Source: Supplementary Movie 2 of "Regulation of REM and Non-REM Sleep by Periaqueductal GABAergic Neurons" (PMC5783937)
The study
The authors manipulate and record GABAergic neurons of the ventrolateral periaqueductal gray (vlPAG), a midbrain region, in mice, and relate their activity to wakefulness, REM sleep and non-REM (NREM) sleep.

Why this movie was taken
It is an example session of calcium imaging in a freely moving GAD2-Cre mouse. GABAergic neurons express GCaMP6f (brighter when calcium rises, a proxy for activity), imaged at 10 Hz through an implanted GRIN lens with a miniature head-mounted microscope. Left: greyscale fluorescence, with arrows on two cells (ROI1, ROI2) and the current brain state printed at lower right. Right, top to bottom: EEG spectrogram (0-30 Hz), EMG amplitude (neck muscle), and ∆F/F traces of the two ROIs over background colours for brain state (grey NREM, cyan REM, purple wake). The right panels fill in as time runs; the time axis covers a little over 240 s. Playback 10x. Scale bar 100 µm. A title overlay appears at the start.

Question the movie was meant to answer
Does the calcium activity of these neurons vary with brain state, and if so how?

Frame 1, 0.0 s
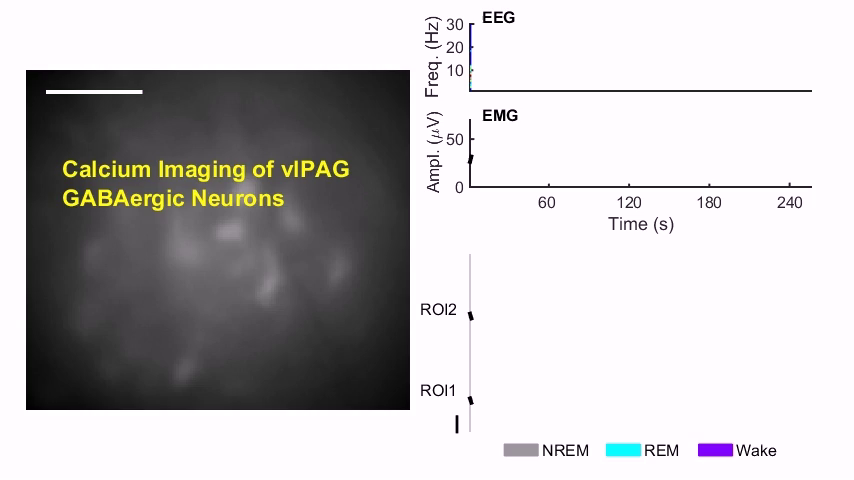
The GABAergic neurons of the vlPAG are inhibitory cells in the midbrain, filmed here while the mouse moves and sleeps freely. In other work, inactivating this region increases REM sleep, and its GABAergic cells are thought to suppress REM-generating neurons in the pons, such as those of the sublaterodorsal area. When these neurons fire, calcium enters through voltage-gated channels and binds GCaMP6f, so fluorescence follows spiking with a lag of a fraction of a second and a slower decay. The EEG and EMG supply the state: slow, high-amplitude cortical waves with low muscle tone in NREM, theta with muscle atonia in REM, and a desynchronised EEG with variable, often high tone in wake. The experiment asks whether individual neurons change their activity as the brain moves between these states.

At the start, perhaps half a dozen cell bodies stand out from a diffuse glow, probably out-of-focus neurons and neuropil. Their unequal brightness could reflect expression level, depth or resting calcium as much as firing. The animal is probably in NREM, since the sliver of state shading looks grey, though it could be just the axis line. Muscle tone near 30 µV cannot settle this alone, and both ROI traces are too short to show a trend.

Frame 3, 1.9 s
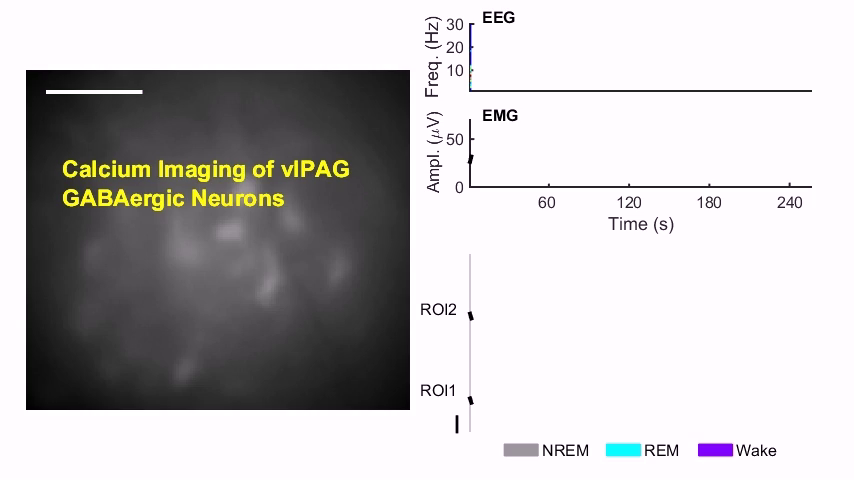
The neurons show no calcium change here, but this says nothing about whether they are quiet. The EEG, EMG and both ROI traces have not lengthened at all, although about 2 s of recording should have passed, so the opening image is almost certainly being held while the title is shown. A living recording would also be expected to show at least small changes in muscle tone and fluorescence over that time. The cell bodies keep the same relative brightness because they are most likely being seen at a single instant, so steady firing, silence or a stable brain state cannot be inferred. Whether these GABAergic cells follow sleep and wake remains open until the traces start to run, and the NREM reading is still provisional.

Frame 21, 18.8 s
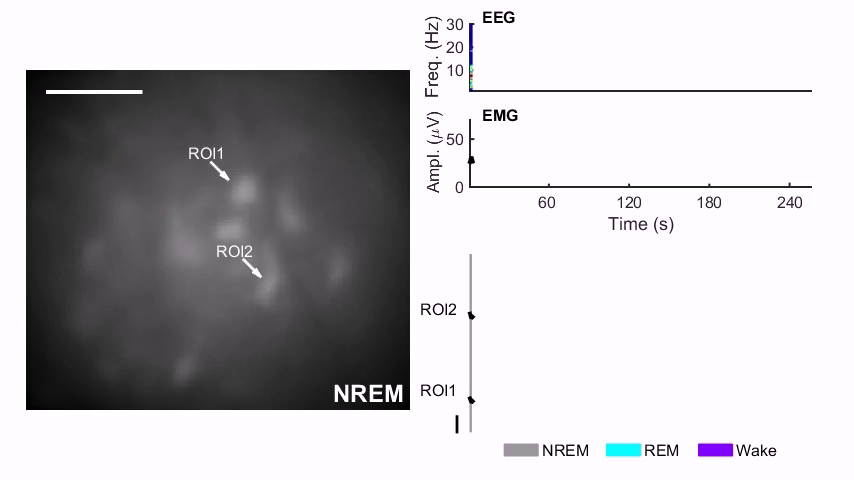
The mouse is in NREM sleep, now confirmed by the printed state and the grey shading, so the earlier provisional reading holds. Recording has only just begun to advance after the title: the traces cover only the first few seconds, which gives the neurons a starting level rather than a response.

The two cells to follow are separate cell bodies about 100 µm apart. ROI2 and the glow around it are within a few per cent of the held image, so neither has clearly brightened or faded. Both traces begin with a small dip. This could be GCaMP6f calcium decaying after earlier spikes, but it is too brief and too small to tell from noise. Muscle tone stays near 30 µV, consistent with quiet sleep. Any state dependence must wait for a transition.

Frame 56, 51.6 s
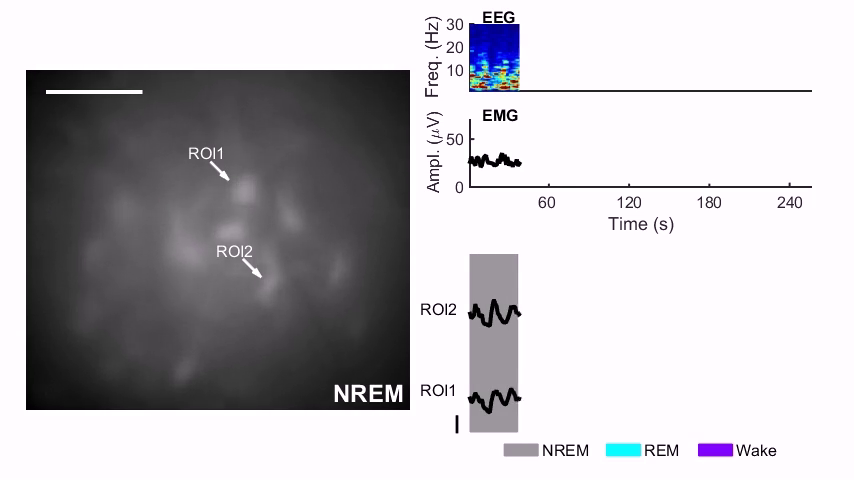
The mouse stays in NREM sleep, and both neurons fluctuate around a baseline without any sustained rise. In the 38 s or so now recorded, EEG power sits mostly below 10 Hz, in bursts, and muscle tone holds at about 25-30 µV with brief rises to almost 35 µV, as expected when the cortex cycles between slow-wave up and down states without movement. The traces peak near 5, 19 and 33 s with dips between, so the initial fall was one phase of this fluctuation, not the start of a decline.

ROI1 and ROI2 rise and fall almost together, though ROI2 swings further around 19 s. The glow between the cells follows the same swings, so part of each peak is shared, from neuropil, blood-flow changes or slight brain motion. Around 19 s both cell bodies clearly brighten above their surroundings, as a burst of spiking in these neurons would make them do. Near 33 s ROI1 gains nothing over its surroundings and ROI2 only a little, so that peak is mostly a change across the field. Shared synaptic input or slow neuromodulatory drive could coordinate the cells and their neuropil. The swings last several seconds, so each would reflect clustered spiking at most, not single spikes. They set a provisional NREM baseline against which a state change must stand out.

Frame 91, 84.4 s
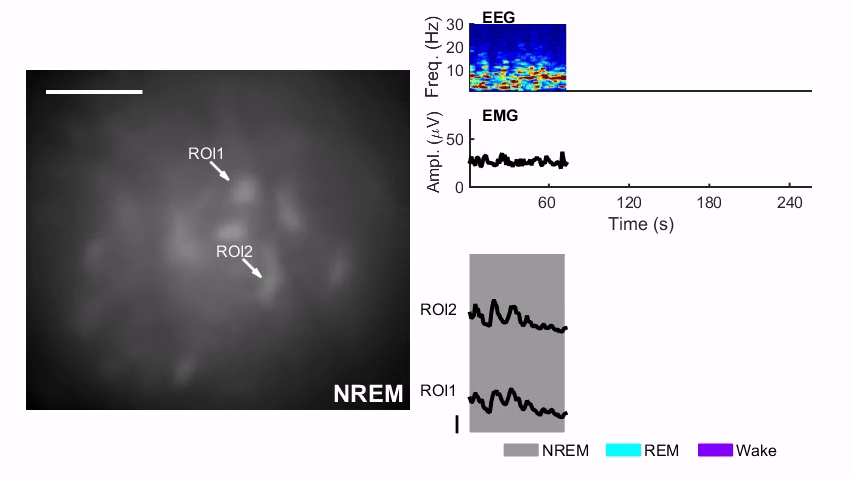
Both neurons settle to their lowest calcium level so far while the mouse is still scored NREM. After the peak near 33 s on the recording clock they fall, rebound briefly near 44 s, then sink and fluctuate much less from about 55 s to 72 s. The most likely cause is sparser burst firing, through withdrawn excitation or added inhibition. Photobleaching would give a steadier decline and would not damp the swings. A shared neuropil or focus change may add to the fall, but both cell bodies also lose brightness relative to the glow beside them, so it is at least partly their own.

The EEG shifts over roughly the same period, with power around 6-10 Hz becoming stronger and more continuous. This could be theta intruding as sleep moves toward REM, which would fit inhibitory cells releasing REM circuits, but that is a guess without a transition. A brief EMG spike near 70 s, probably a twitch, is followed by no more than a slight upturn in the traces. The first 38 s is therefore not a fixed NREM baseline, as I had treated it: activity varies within this state.

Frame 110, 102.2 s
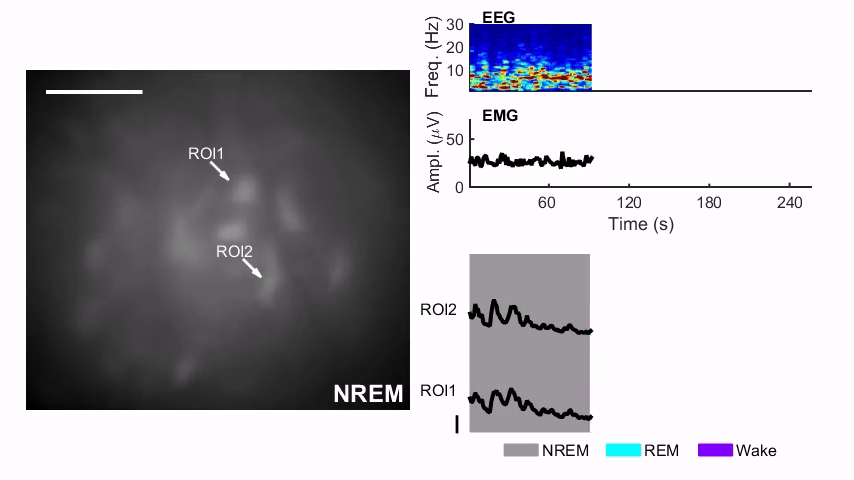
Both neurons stay at the low end of their range, and the burst-like swings seen early in this NREM period do not return. From about 71 to 76 s on the recording clock both traces show one small rise, then sink by about 82 s to levels as low as or slightly below the earlier trough and stay nearly flat to 91 s. Flattening at a floor suggests their spiking is now sparse, though ∆F/F cannot show that it has stopped.

The small rise began about when the muscle twitched near 70 s, but the glow across the field brightens by as much as the two cells, which gain nothing over their surroundings. Neuropil activity, tissue motion or blood flow therefore explains it better than firing in these two neurons, and chance timing is also possible.

The EEG keeps a strong, nearly continuous 6-10 Hz band while muscle tone holds near 25-30 µV. Quieting of these cells alongside theta-like activity fits a drift toward REM, probably with inhibition on REM circuits already easing, but the state is still scored NREM.

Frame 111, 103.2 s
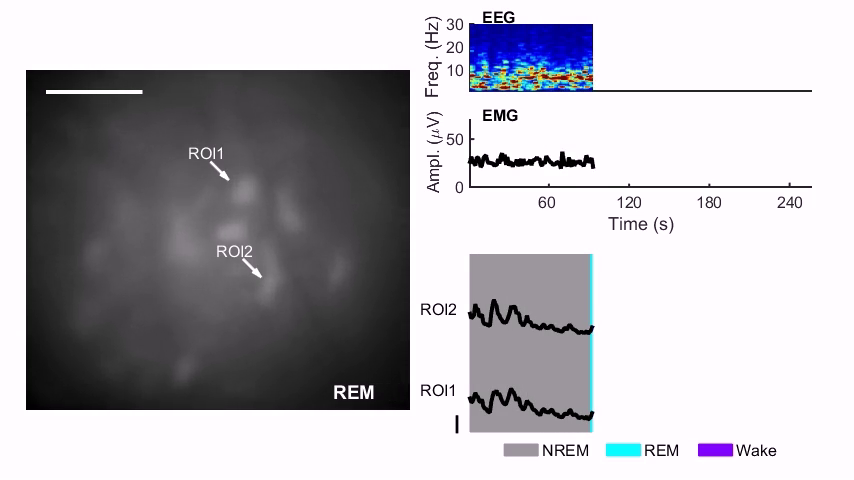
The mouse has just entered REM sleep, as printed and marked by the first sliver of REM shading at about 91-92 s on the recording clock. This supports the earlier guess that the theta-like EEG and falling calcium were a drift toward REM. The 6-10 Hz band runs on without a visible break, so the scored boundary probably marks a threshold within a gradual change. Muscle tone dips to about 20 µV, near its lowest so far, which fits atonia starting as brainstem inhibition reaches motor neurons, but one dip is not enough.

Both neurons were therefore near their lowest calcium level as REM began, as expected if they restrain REM circuits and must quieten first. Their traces now tick up together, though by no more than the small rise near 71-76 s. The surrounding glow brightens about as much as the cells do, so a neuropil, blood-flow or focus change explains the tick better than a burst in these two neurons. Only a longer REM record can show whether they stay quiet.

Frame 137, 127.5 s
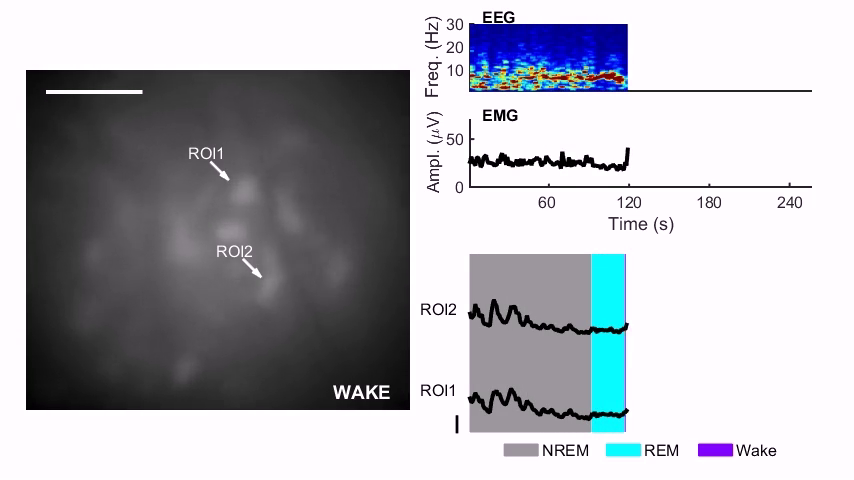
The mouse completes a REM episode of about 25 s and has just woken, at about 117 s on the recording clock, while both neurons stayed quiet throughout REM. The REM state itself is now convincing: theta sharpens into a dense band at about 6-9 Hz, power below it falls, and muscle tone settles near 20 µV, so the dip at REM entry was the start of sustained low tone. The uptick at that entry did not grow. Calcium stays almost flat, at or slightly above the late-NREM floor and well below the early-NREM peaks, which fits sparse firing that leaves REM circuits disinhibited.

On waking, muscle tone jumps to about 40 µV and both traces turn upward. If these cells suppress REM, renewed firing could help end it, but arousal input could equally drive them. The rise is still small, its order relative to the EMG is unclear, and head movement could contribute, so a longer wake record is needed.

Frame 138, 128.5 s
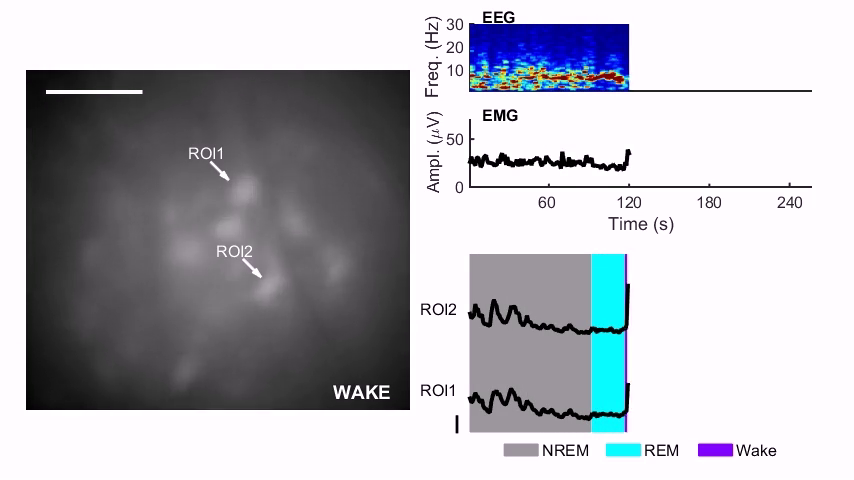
Both neurons fire up strongly just after waking, ending the quiet that lasted through REM. Within about a second, calcium climbs steeply from the REM floor: ROI2 passes its highest NREM peak, and ROI1 reaches or slightly exceeds its own. A rise this fast fits a burst of closely spaced spikes, probably driven by arousal-related excitation or by release from inhibition.

The steep part follows the jump in muscle tone, which has already eased to about 35 µV. That weakens the idea that a strong surge in these two cells ended REM, though the small upturn at the transition could still have contributed, as could other cells.

The glow across the whole field also jumps, by about a sixth, so part of the rise is shared neuropil signal or a movement-related focus shift, and ROI2's outline alters slightly. Even so, ROI1 and especially ROI2 brighten well beyond their surroundings. A diffuse patch beside the group and the cell on its far side do so too, whereas the lowest cell and the one lying between ROI1 and ROI2 brighten no more than the glow around them. The response therefore probably involves some of these neurons and not others. Whether activity lasts through wake or marks only the transition remains open.

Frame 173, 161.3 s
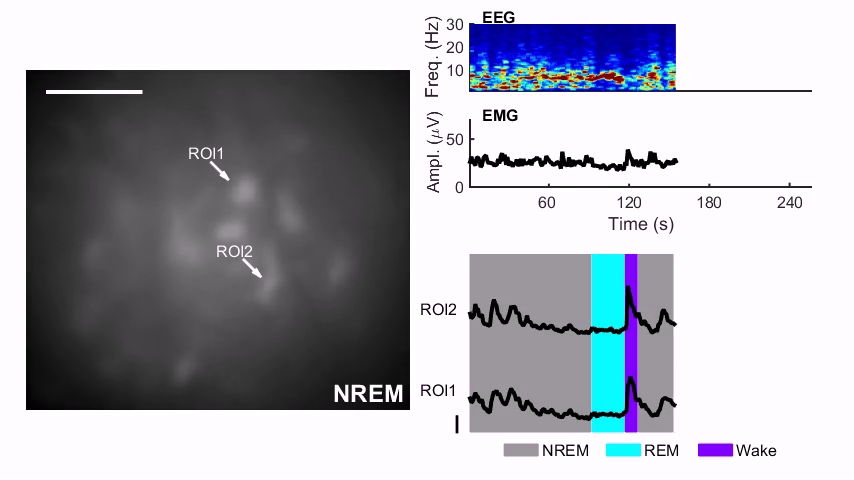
Both neurons turn the surge at waking into a brief transient: calcium falls while the mouse is still awake and keeps falling as NREM resumes at about 126-127 s on the recording clock. ROI2 peaks near 119 s and ROI1 a second or two later, now clearly above its NREM peaks. The stagger argues against a purely shared artefact. The fall lasts over 15 s, much longer than GCaMP6f's own decay, so spiking probably tapers off, perhaps as arousal drive fades.

Near 138 s both cells reach almost their REM floor, then rebound to a peak around 147 s, somewhat below their early-NREM maxima, and decline again. Burst-like activity has thus returned to NREM, along with renewed low-frequency EEG power. A muscle-tone rise to about 35 µV near 136-139 s coincides with the calcium trough, so the cells do not simply follow movement, though a delayed response to a microarousal is possible. The low point also shows that low calcium alone does not trigger REM.

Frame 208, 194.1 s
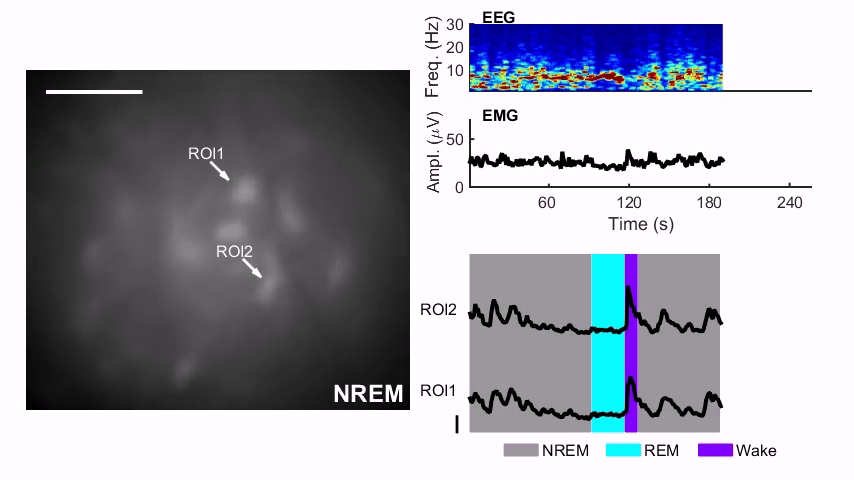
Both neurons quieten again and then reactivate within the same NREM period, so sparse firing again fails to lead into REM. By about 160 s on the recording clock their calcium has sunk close to the REM floor, and apart from a small bump near 165 s, which the surrounding glow largely shares, it stays low until about 175 s. The EEG carries strong power over much of this time, but in shifting patches spread over about 5-12 Hz rather than the narrow theta band seen before and during REM, and muscle tone does not settle to its REM low. The REM-promoting circuits may therefore not have been fully engaged.

Calcium then climbs over a few seconds to a double-topped peak at about 180-185 s, similar to the one at 147 s, and both cells rise well above their surroundings. The 6-10 Hz power drops to less than half as the climb begins and recovers as calcium falls again after 185 s. Calcium was also high when this power was weak around 147 s, and low when it was strong before REM. The neurons and this EEG rhythm therefore tend to alternate, as expected if one slow fluctuation in arousal raises the first and suppresses the second. Muscle tone rises to about 35 µV near 173 s, a few seconds before the climb, echoing the order near 138 s. A delayed response to microarousals is possible, but two examples could be chance.

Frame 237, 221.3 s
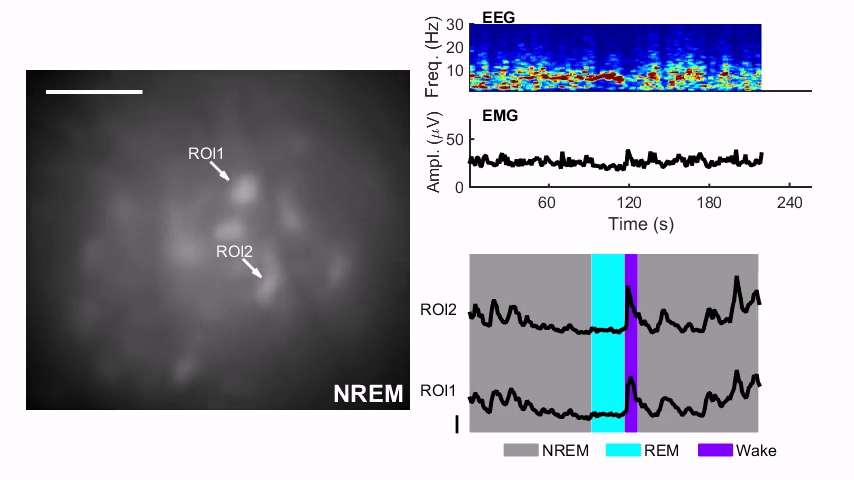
Both neurons become strongly active within NREM, showing that high activity is not limited to waking. After a brief dip near 190 s on the recording clock, ROI1's calcium climbs in steps. ROI2 rises little at first, then steeply, and both peak near 200 s above their waking peaks. They fall over several seconds, but stay well above the REM floor and rise again near 215 s to about the waking level. Repeated clustered firing on a raised baseline probably reflects growing excitatory drive and would hold REM circuits more firmly in check.

Muscle tone reaches almost 40 µV near 200 s, so the first peak may accompany a microarousal too short to be scored as wake, and movement could inflate it. However, ROI1 was already climbing, and the second calcium peak precedes a rise in tone near 219 s. This weakens my delayed-response idea: the same fluctuating arousal drive more plausibly acts on both the neurons and the muscle, without fixed timing.

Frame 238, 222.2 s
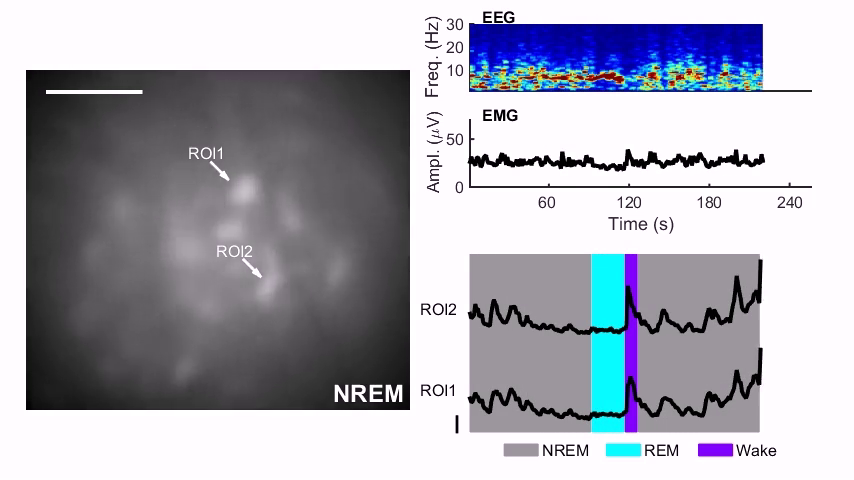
Both neurons, already strongly active, brighten to the highest level of the record so far while the mouse is still scored NREM. Within about a second on the recording clock, near 218-219 s, the ROI1 and ROI2 traces shoot past the 200 s peaks. Most of this jump is not theirs alone: the whole field brightens by about a fifth at the same moment, and only about a fifth of the increase in each cell stands above its surroundings. That remainder still takes both cells to their largest excess so far, which fits another burst of spiking on top of the activity near 215 s. The field-wide part could be a synchronous burst in the neuropil of many cells, or a change in focus or light as the brain moves.

The surge resembles the one at waking in that muscle tone has just risen to about 35 µV, then eases as the traces climb. The brain may be arousing, with waking not yet scored because states are assigned in blocks of time, but a microarousal within NREM would look the same so far.

The lowest cell and the one between ROI1 and ROI2 brighten only as much as the glow around them, so recruitment beyond the shared change again looks uneven.

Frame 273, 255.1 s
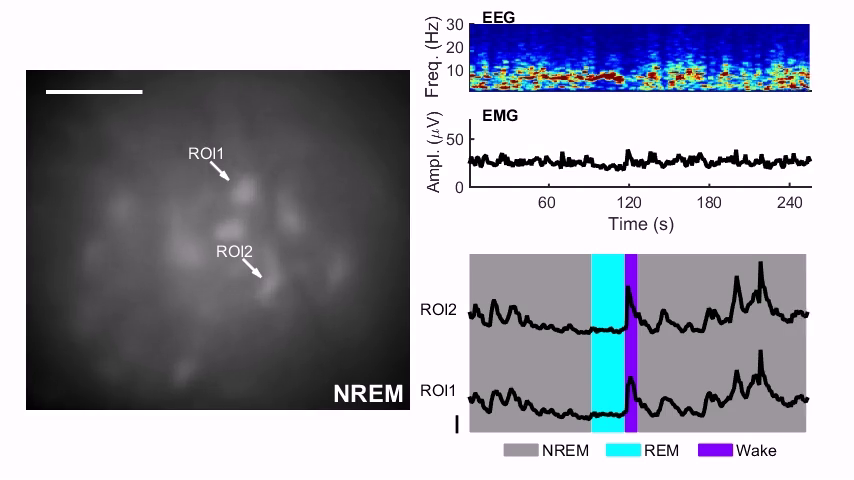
Both neurons wind down slowly while the mouse stays in NREM. The 218-219 s surge was therefore not the onset of scored waking; a microarousal within sleep is possible, though nothing here shows it. The sharp part of the spike disappears within about a second or two because the glow across the field falls back, so much of it was a brief shared change, from neuropil or movement. The two cell bodies behave differently: they stay at nearly their greatest excess over the surroundings for a further three seconds or so, then fade until about 240 s. That decline is too slow for GCaMP6f decay alone, so firing probably tapers off before a small shared rebound near 250 s.

Calcium ends modestly above the REM floor. EEG power below 10 Hz strengthens, but muscle tone fluctuates around 25-35 µV without REM-like atonia, and no second REM episode appears.

In these two cells, activity is low throughout the one REM episode, rises at waking and varies widely within NREM. That fits a REM-suppressing role, but one REM episode and one brief waking bout cannot establish cause.

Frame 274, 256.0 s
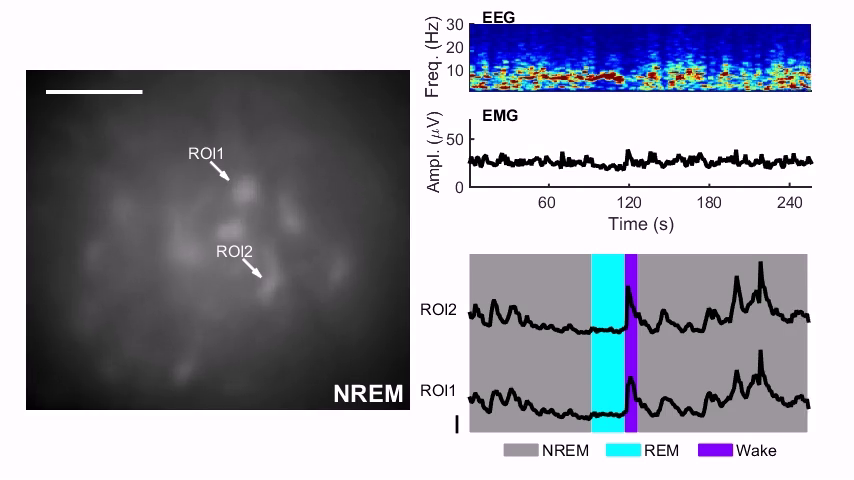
Both neurons let the small rebound near 250 s die away, and the mouse stays in NREM. In about one second their calcium dips together, leaving ROI1 and ROI2 roughly a fifth of the way up from the REM floor to their highest peak. The dip could include a brief pause in spiking with GCaMP6f decaying, like the fluctuations seen throughout this sleep. However, an unmarked cell on the far side of the group and the glow around it fade too, and the two cells lose little relative to their surroundings, so a shared neuropil or focus change probably accounts for most of it. Muscle tone holds near 25 µV with no REM-like drop, and a dip this short cannot show whether the cells are quietening toward another REM episode, especially as low calcium has twice failed to lead there.

The record supports state-related activity in these two cells, but not a cause of the transitions.

